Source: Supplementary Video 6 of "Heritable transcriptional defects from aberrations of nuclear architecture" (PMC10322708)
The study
The authors make human cells mis-segregate chromosomes so that some end up in micronuclei (MN, small separate nuclei), then use live imaging and single-cell RNA sequencing to study transcription, chromatin and DNA damage of those chromosomes.

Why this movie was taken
It is one of three examples following micronuclei with a live DNA-damage marker. Cells are RPE-1 (non-cancer human retinal epithelium), with micronuclei induced by nocodazole block and release after TP53 siRNA. Top left, merge; the other panels are single channels in inverted grey (darker = more signal): top right GFP-H2B (chromatin); bottom left RFP-NLS (nuclear import marker; its loss from a nucleus reports envelope rupture); bottom right SNAP-MDC1, far-red dye (a protein that binds γH2AX at damaged DNA). The first frame labels two micronuclei as already ruptured. Spinning-disk confocal, 40x, one image every 3 min; printed clock 0 to 279 min. The printed scale bar is 50 µm, which looks too large for these nuclei and may be mislabelled.

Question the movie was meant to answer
Where and when is MDC1 signal seen in this cell, and what becomes of the chromosomes in the micronuclei?

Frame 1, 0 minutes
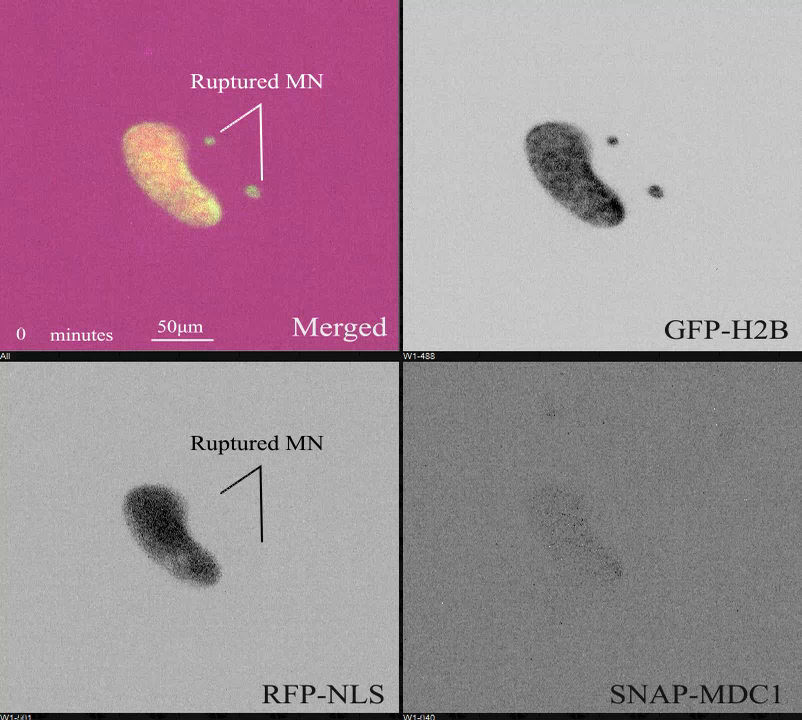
This RPE-1 cell is in interphase, with most of its genome in one large nucleus and a small remainder stranded in two micronuclei, probably from chromosomes mis-segregated after nocodazole release. An intact envelope lets a nucleus import and hold NLS-bearing proteins, including repair factors. Micronuclear envelopes are known from other work to be fragile, and once they rupture they rarely reseal, exposing the chromatin to cytoplasm. The TP53 siRNA presumably lets such a cell keep cycling despite mis-segregation, so the stranded chromosomes can be followed, possibly into mitosis.

The primary nucleus is sealed and importing: it concentrates RFP-NLS, and its H2B is textured but uncondensed, with no sign of mitotic entry. Both micronuclei carry compact H2B-labelled chromatin beside the nucleus's concave side but show no RFP-NLS, so they have already lost compartmentalization, at an unknown time before filming.

MDC1 is only a faint, grainy haze in the primary nucleus, probably the unbound pool, and neither micronucleus shows a focus above background. That could mean little γH2AX there, but MDC1 is itself a nuclear protein, so a ruptured micronucleus may fail to collect it even if its DNA is broken. The missing signal therefore does not prove intact DNA.

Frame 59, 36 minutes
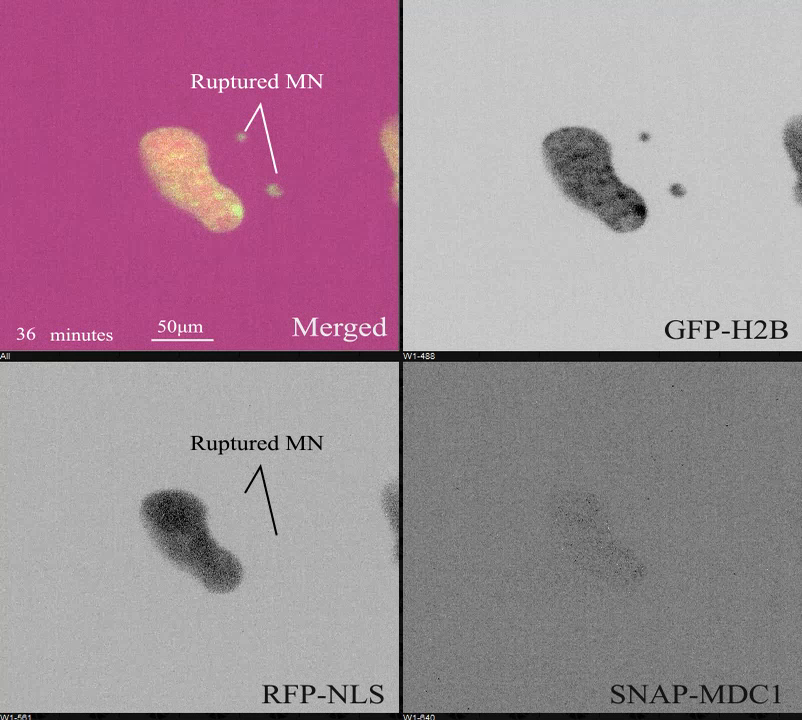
The cell remains in interphase and the two micronuclei stay ruptured. Neither regains RFP-NLS over 36 minutes (their signal stays within a few percent of the primary nucleus's), so neither has restored detectable import, which fits the persistent rupture described in other work (PMC8605325). Their H2B-labelled chromatin stays as compact, separate bodies travelling with the nucleus. The smaller one only fades and returns between time points, probably by moving through the focal plane rather than by losing chromatin.

In the primary nucleus, single H2B clumps and the dense patch already present at its narrow end sharpen and blur between time points, but the chromatin is overall no coarser at 36 minutes than at the start. The nucleus also keeps its elongated shape and its RFP-NLS, so nothing here indicates compaction toward mitosis.

MDC1 stays a faint nuclear haze without foci in the nucleus or micronuclei, so the fragments' prolonged exposure to cytoplasm has not yet produced detectable MDC1 accumulation.

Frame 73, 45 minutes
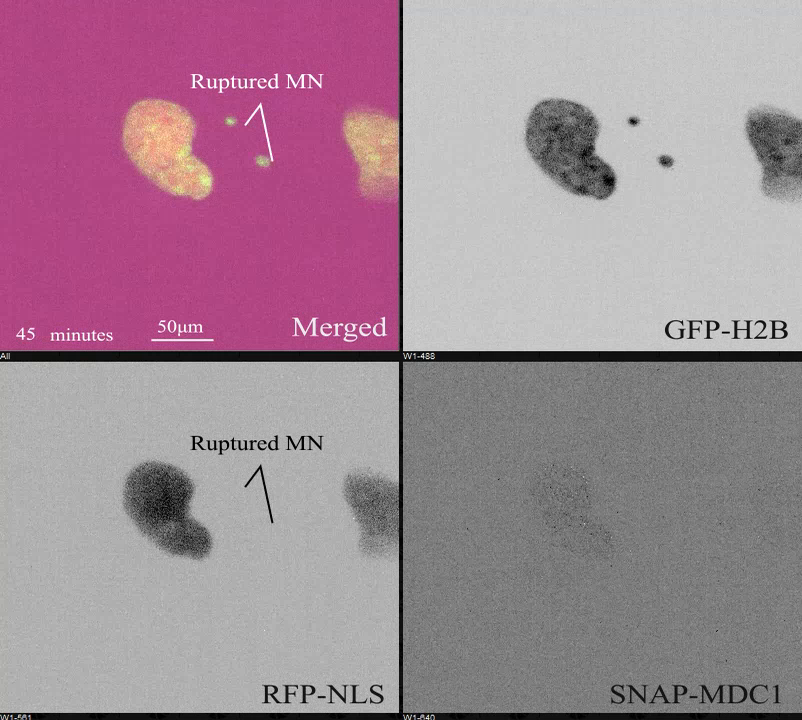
The cell is still in interphase: the primary nucleus holds RFP-NLS behind a closed envelope while cytoskeletal forces probably bend it. Over these nine minutes it shortens clearly, its length-to-width ratio falling from about 2.1 to 1.6, and it bends more sharply at its waist. Dense H2B is easier to see there, beside the persistent patch at the narrow end, but the nucleus as a whole is no coarser than before. Stacking of chromatin by the fold therefore explains the clumps better than the start of mitotic compaction.

Both micronuclei also show more concentrated H2B by 45 minutes, most clearly the smaller one. Condensing chromatin should shrink without gaining histone, yet the smaller body becomes both larger in outline and over 40% brighter in total H2B. It has more probably come into focus than tightened. Neither regains RFP-NLS.

MDC1 remains a faint nuclear haze without foci on the micronuclei, so there is still no detectable MDC1 recruitment to their chromatin.

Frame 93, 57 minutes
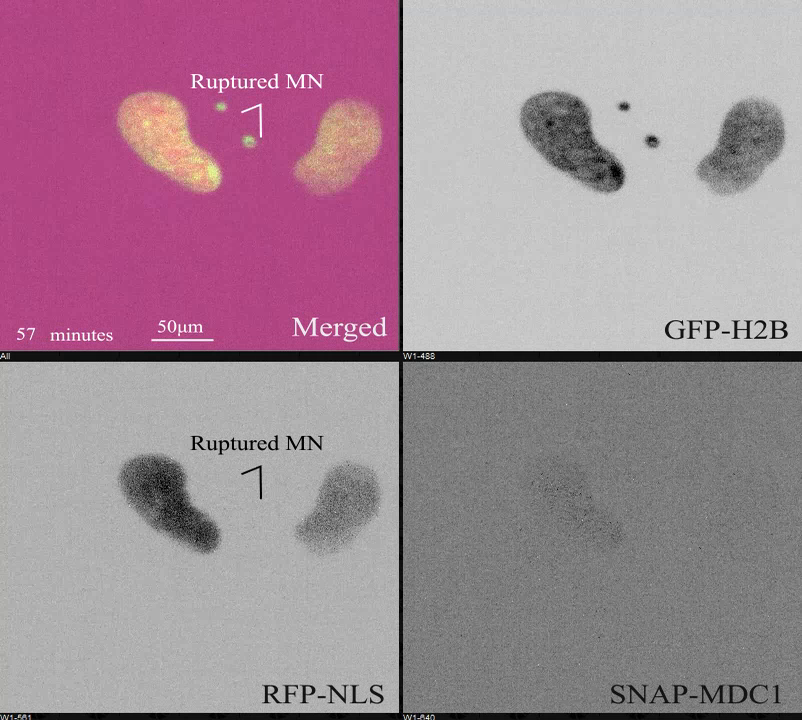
The cell remains in interphase, and its primary nucleus behaves as a deformable, sealed body rather than one preparing to divide. It folds most sharply at 48 to 51 minutes, then straightens and lengthens by 57, probably as cytoskeletal forces on it change. The dense H2B at the waist spreads out as the fold opens, which favours stacking of chromatin by bending over the mitotic compaction considered earlier; only the patch at the narrow end persists. RFP-NLS stays concentrated throughout, so this bending causes no detectable leak.

The micronuclei move with the nucleus and remain without RFP-NLS. The larger one turns paler and more diffuse, then looks compact again at 57 minutes, so the tightening suggested at 45 was more likely a change in focus or orientation than progressive condensation.

MDC1 shows no foci on either micronucleus. The neighbouring cell's nucleus also retains RFP-NLS but has barely any MDC1 haze, perhaps because it expresses less reporter.

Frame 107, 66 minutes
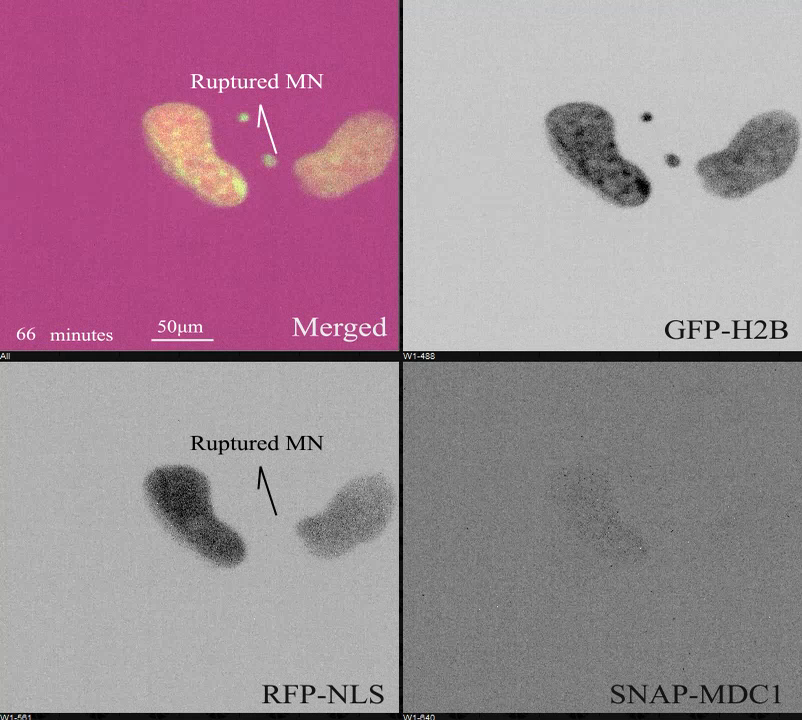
The cell remains in interphase, but its chromatin is becoming coarser in a way that folding alone explains less well. From 63 minutes, discrete dense H2B clumps appear along the waist and narrow half, and the patch at the narrow end darkens, although the nucleus has not returned to its sharp 48 to 51 minute fold. This reopens the early compaction that I discounted at 57 minutes, though a change in focal plane could also sharpen existing heterochromatin. RFP-NLS remains concentrated, so the envelope is still closed and there is no mitotic entry.

The micronuclei move with the primary nucleus toward the neighbouring cell, consistent with all three sharing one cytoplasm. Neither regains RFP-NLS. The larger becomes paler from 60 minutes while the smaller stays compact, so their chromatin is not condensing together; the paling has reversed before and need not mean DNA loss.

MDC1 is still a faint haze in the primary nucleus, with no focus on either micronucleus.

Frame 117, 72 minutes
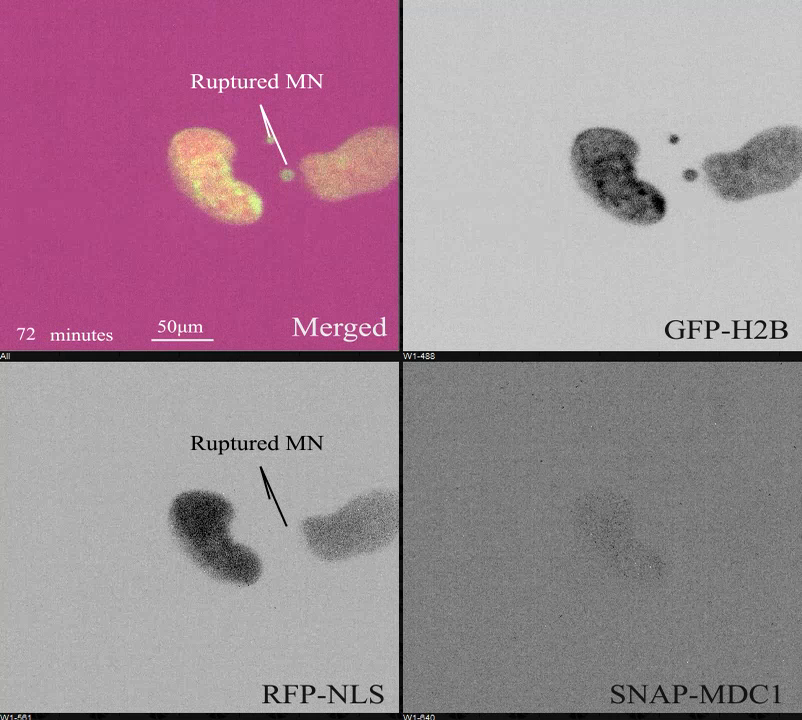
The cell is still in interphase, and its primary nucleus is again being bent and moved as a sealed body, probably by the cytoskeleton. Little changes until 69 minutes; then the nucleus shortens and its waist narrows again. Dense H2B gathers in the waist and narrow half while the wide lobe becomes smoother and loses most of its clumps. Prophase compaction should spread through the whole nucleus, so this regional pattern weakens the early compaction I reopened at 66 minutes and favours folding or tilting of existing heterochromatin. RFP-NLS remains concentrated, so this renewed bending has not detectably opened the envelope.

Both micronuclei travel in the primary nucleus's direction, even as the larger comes close to the neighbouring nucleus, supporting their assignment to this cell. Neither regains RFP-NLS. The smaller now pales too, which argues against condensation but could reflect focus. MDC1 forms no focus on either, so damage signalling there remains undetected.

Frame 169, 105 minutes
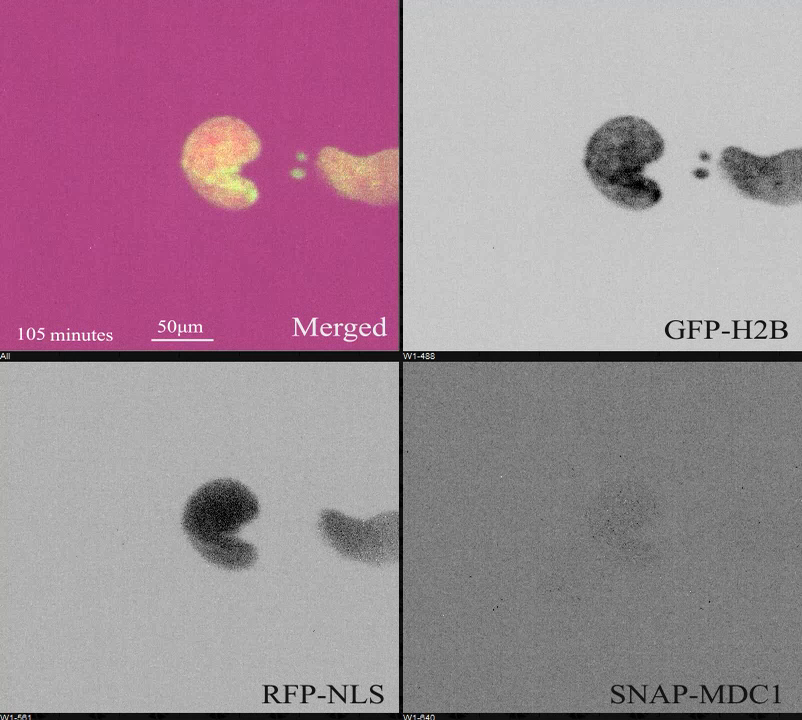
The cell is still in interphase, but its primary nucleus is folding more deeply than at any earlier point. The waist indents gradually to about 90 minutes, then faster, until a deep cleft facing the micronuclei nearly separates the two lobes. Microtubule motors or actomyosin probably drive this, perhaps around the centrosome, but neither is labelled. The outline also becomes shorter and rounder, which could be early cell rounding before mitosis or simply the fold. H2B is densest along the cleft and narrow lobe rather than throughout the nucleus, so folding remains the better explanation. RFP-NLS remains concentrated in both lobes, so even this deformation has not detectably opened the envelope.

The micronuclei steadily converge, ending close together but distinct, probably carried by the same cytoplasmic forces. The larger looks denser and elongated by 105 minutes, reversing its paling, while the smaller looks fainter, so shared condensation is not established. Neither regains RFP-NLS or gains an MDC1 focus.

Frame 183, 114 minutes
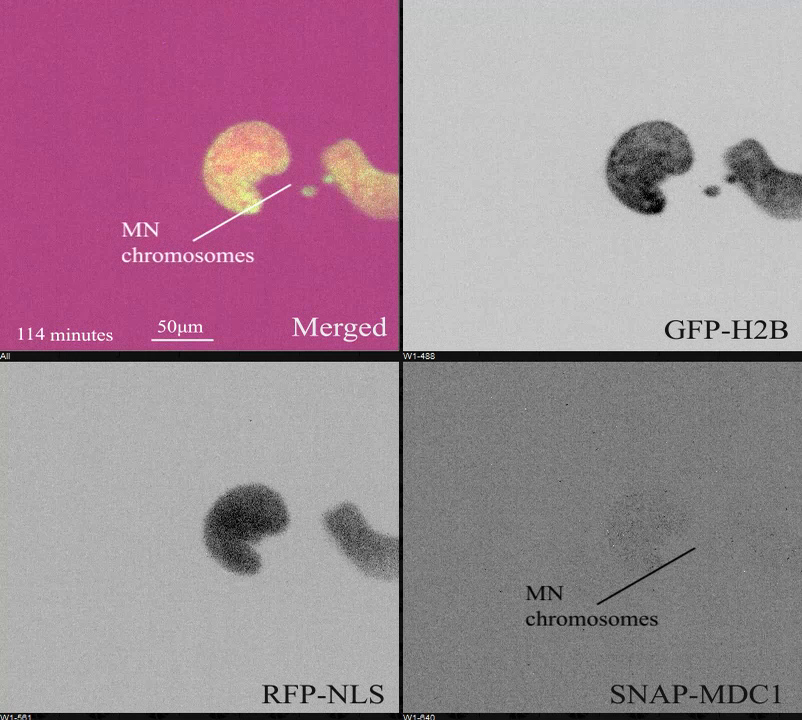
The cell remains in interphase, and its primary nucleus relaxes the deep fold while moving toward the micronuclei. The cleft widens into a broad notch, so the force that was indenting it has probably eased or shifted. As the fold opens, H2B clumps become easier to see in the wide lobe, with dense spots near the nuclear edge. Folding alone explains this less well than the earlier regional clumping, so early prophase is possible again, though focus or rotation could also reveal heterochromatin. RFP-NLS stays concentrated and more even between the lobes, so the envelope is still closed.

The micronuclei move the same way, but the smaller one travels farther and now abuts or overlaps the neighbouring nucleus. Without a membrane marker, this makes my assignment of both to this cell less secure. The larger briefly shows a paler centre, probably uneven chromatin packing, then looks compact again. Neither regains RFP-NLS, and the annotated micronuclear chromosomes still show no MDC1 focus.

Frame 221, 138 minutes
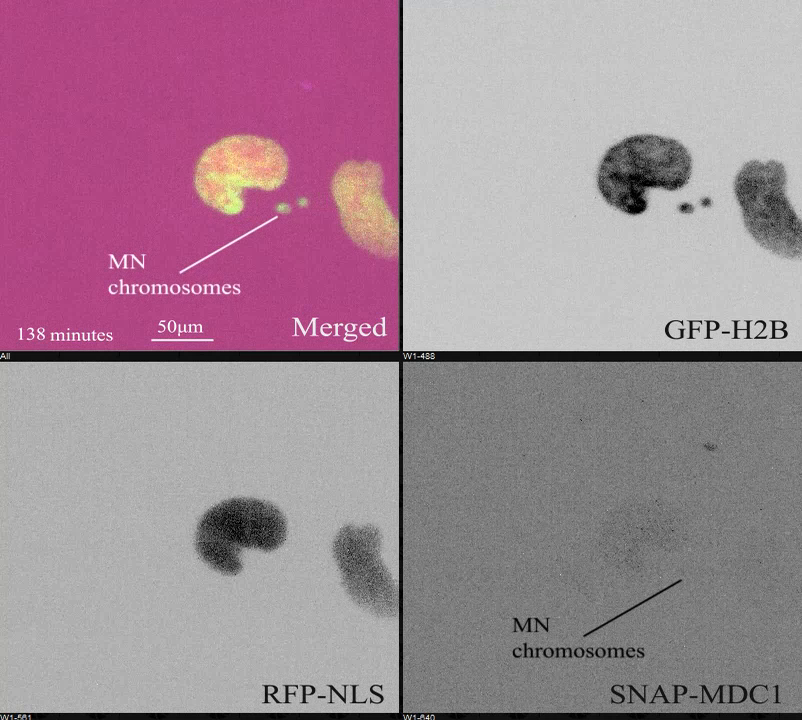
The cell remains in interphase or, at most, early prophase, and its two micronuclei are carried back alongside the primary nucleus. By 123 minutes the smaller one has cleared the neighbouring nucleus. It then tracks the larger as that nucleus moves away, so the doubt I raised at 114 minutes about which cell owns it weakens: the earlier contact was probably just overlap.

The primary nucleus keeps its notch while the wide lobe broadens. From about 126 minutes, dense H2B streaks run inward from the notch, probably heterochromatin gathered along an infolded envelope. By 138 minutes the wide lobe is coarser too, which keeps early compaction possible but not established. RFP-NLS is still concentrated, though weaker in the H2B-dense narrow lobe, perhaps because that lobe is thinner or its packed chromatin leaves less nucleoplasm.

Neither micronucleus regains RFP-NLS or gains an MDC1 focus. The far-red speck appearing from 135 minutes lies away from any H2B, so it is not a damage focus.

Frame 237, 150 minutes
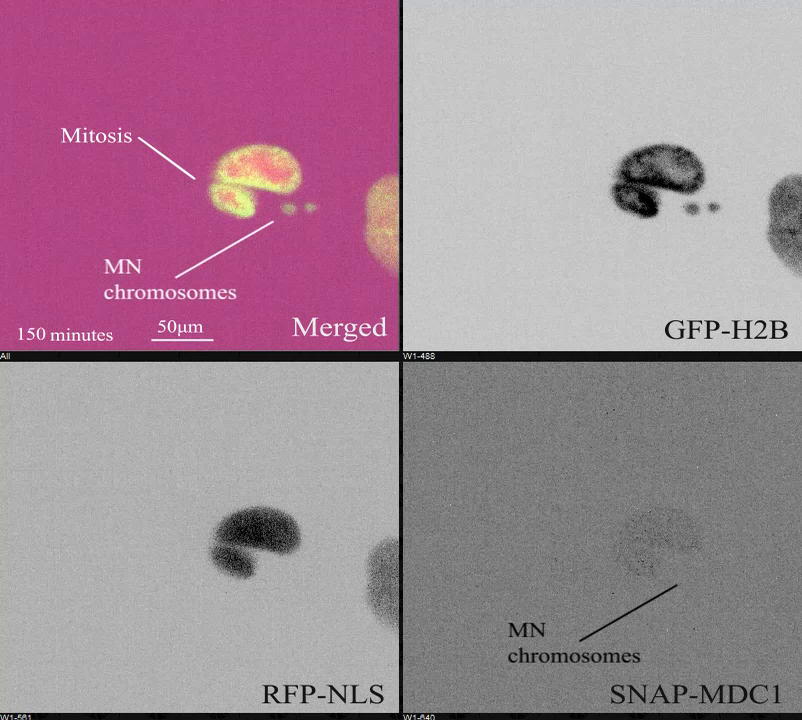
The cell enters prophase, and mitosis begins while the primary nucleus is still sealed. Little changes until 144 minutes. By 147, where the authors mark mitosis, H2B has gathered into a dense rim around both lobes, leaving paler interiors. This is whole-nucleus compaction against the envelope, which folding cannot explain, so the coarsening I left open at 138 minutes was probably its start. RFP-NLS remains concentrated in both lobes, so the envelope has not broken down.

By 150 minutes the cleft cuts almost through the nucleus. In other cells, prophase centrosomes and dynein pull the envelope inward, and that may be happening here, though neither is labelled.

The micronuclei do not visibly condense in step: both turn paler and more diffuse from 147 minutes. They may be responding differently to mitotic kinases, or rising out of focus as the cell rounds. Neither shows an MDC1 focus, so mitotic onset alone has not brought detectable MDC1 to their chromosomes.

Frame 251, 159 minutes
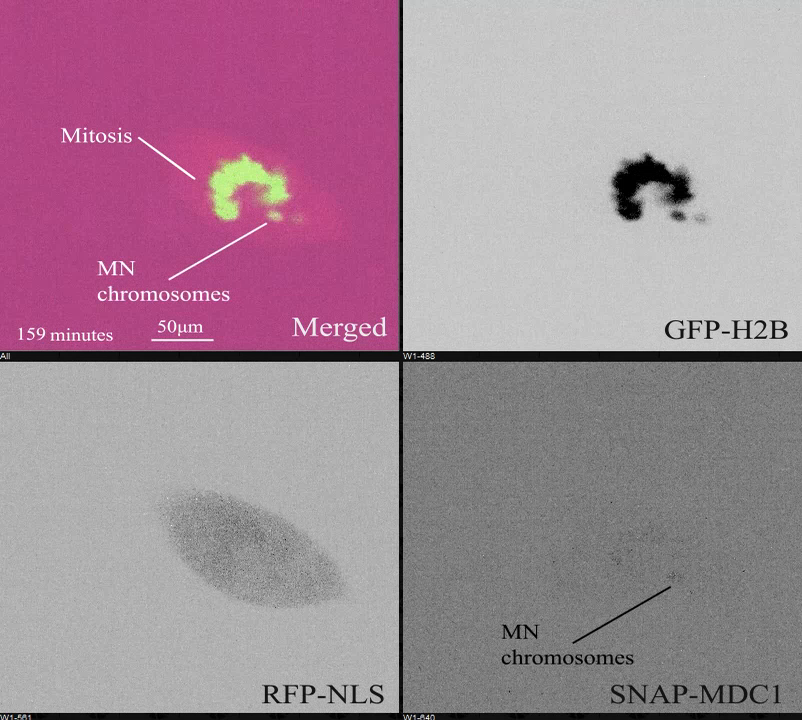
The primary nucleus breaks its envelope down and the cell enters prometaphase. RFP-NLS dims slightly by 153 minutes, then by 156 has spread through the whole cell, so the nuclear barrier is lost within about three minutes, probably through mitotic kinases disassembling pores and lamina. The chromosomes still line the former nuclear edge then; by 159 they are a dense, ragged horseshoe, probably gathered by spindle microtubules around an unlabelled spindle. The released RFP-NLS also outlines the cell and encloses both micronuclei, which strongly supports their belonging to it.

The larger micronuclear chromatin now lies beside one arm of the horseshoe, still separate; the smaller fades, perhaps leaving focus.

At 159 a faint MDC1 spot coincides with the larger body, the first hint of recruitment there. Release of nuclear MDC1 could let it reach damage already present, as my opening caveat allowed, but fresh mitotic damage would look the same. One weak time point needs confirmation.

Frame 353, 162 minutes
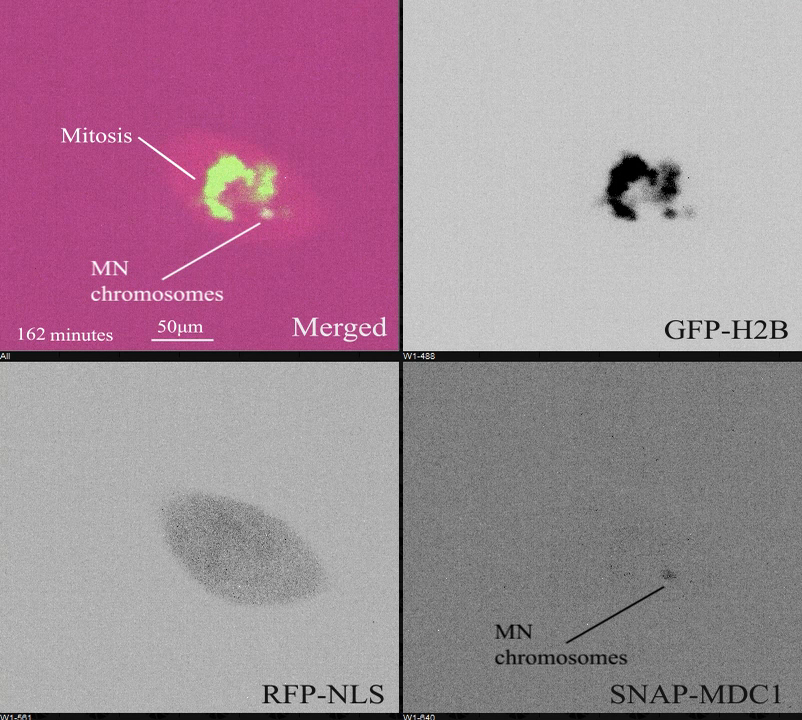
MDC1 is now clearly accumulating on the larger micronuclear body, confirming the weak spot at 159 minutes: its focus is darker and more compact, and still coincides with that body's H2B. The main chromosomes, bathed in the same mixed cytoplasm, show only a faint grainy haze, so this is selective binding, probably to γH2AX, rather than general MDC1 release. Because the focus appeared only after envelope breakdown, newly available MDC1 may be reaching older damage, but new mitotic damage remains possible. In other work, mitotic cells load MDC1 at breaks while blocking later repair steps, so this focus need not mean repair. The smaller body is faint and has no focus, though it may be out of the focal plane.

The cell remains in prometaphase. Its horseshoe has opened into a thick arc and a looser mass, probably as spindle microtubules reposition chromosomes. The micronuclear chromosomes stay separate from both. The shorter RFP-NLS outline suggests continued rounding.

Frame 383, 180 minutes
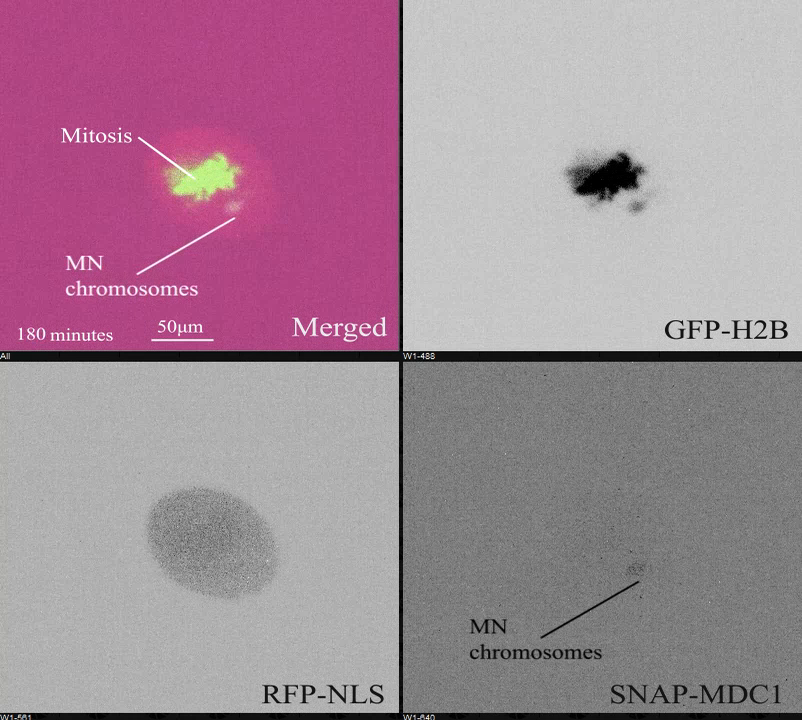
The cell moves through prometaphase toward metaphase: spindle microtubules probably gather the main chromosomes while the micronuclear chromosomes fail to join them. The open arc and looser mass close together by 168 minutes and form a compact, ragged bar by 177, consistent with a metaphase plate seen edge-on. At 174 one chromosome or group juts toward the micronuclear body, then is mostly drawn back within three minutes, probably by late congression. RFP-NLS shows the cell rounding further.

The larger micronuclear body stays just off the plate, pale and fuzzy beside the dense chromosomes. It may lack working kinetochores or consist of acentric fragments; in other RPE-1 work, chromatids from micronuclei often build defective kinetochores (PMC6051344). The smaller body dims to a faint haze but can still be followed on the far side of the larger one, so it too has not visibly joined the plate.

MDC1 remains on the larger body throughout, while neither the aligned chromosomes nor the smaller body gain a comparable focus, so the damage signal is sustained and selective. The focus is weaker and broader at 180, but its H2B fades in nearly the same proportion, so the body has probably drifted out of focus rather than lost MDC1.

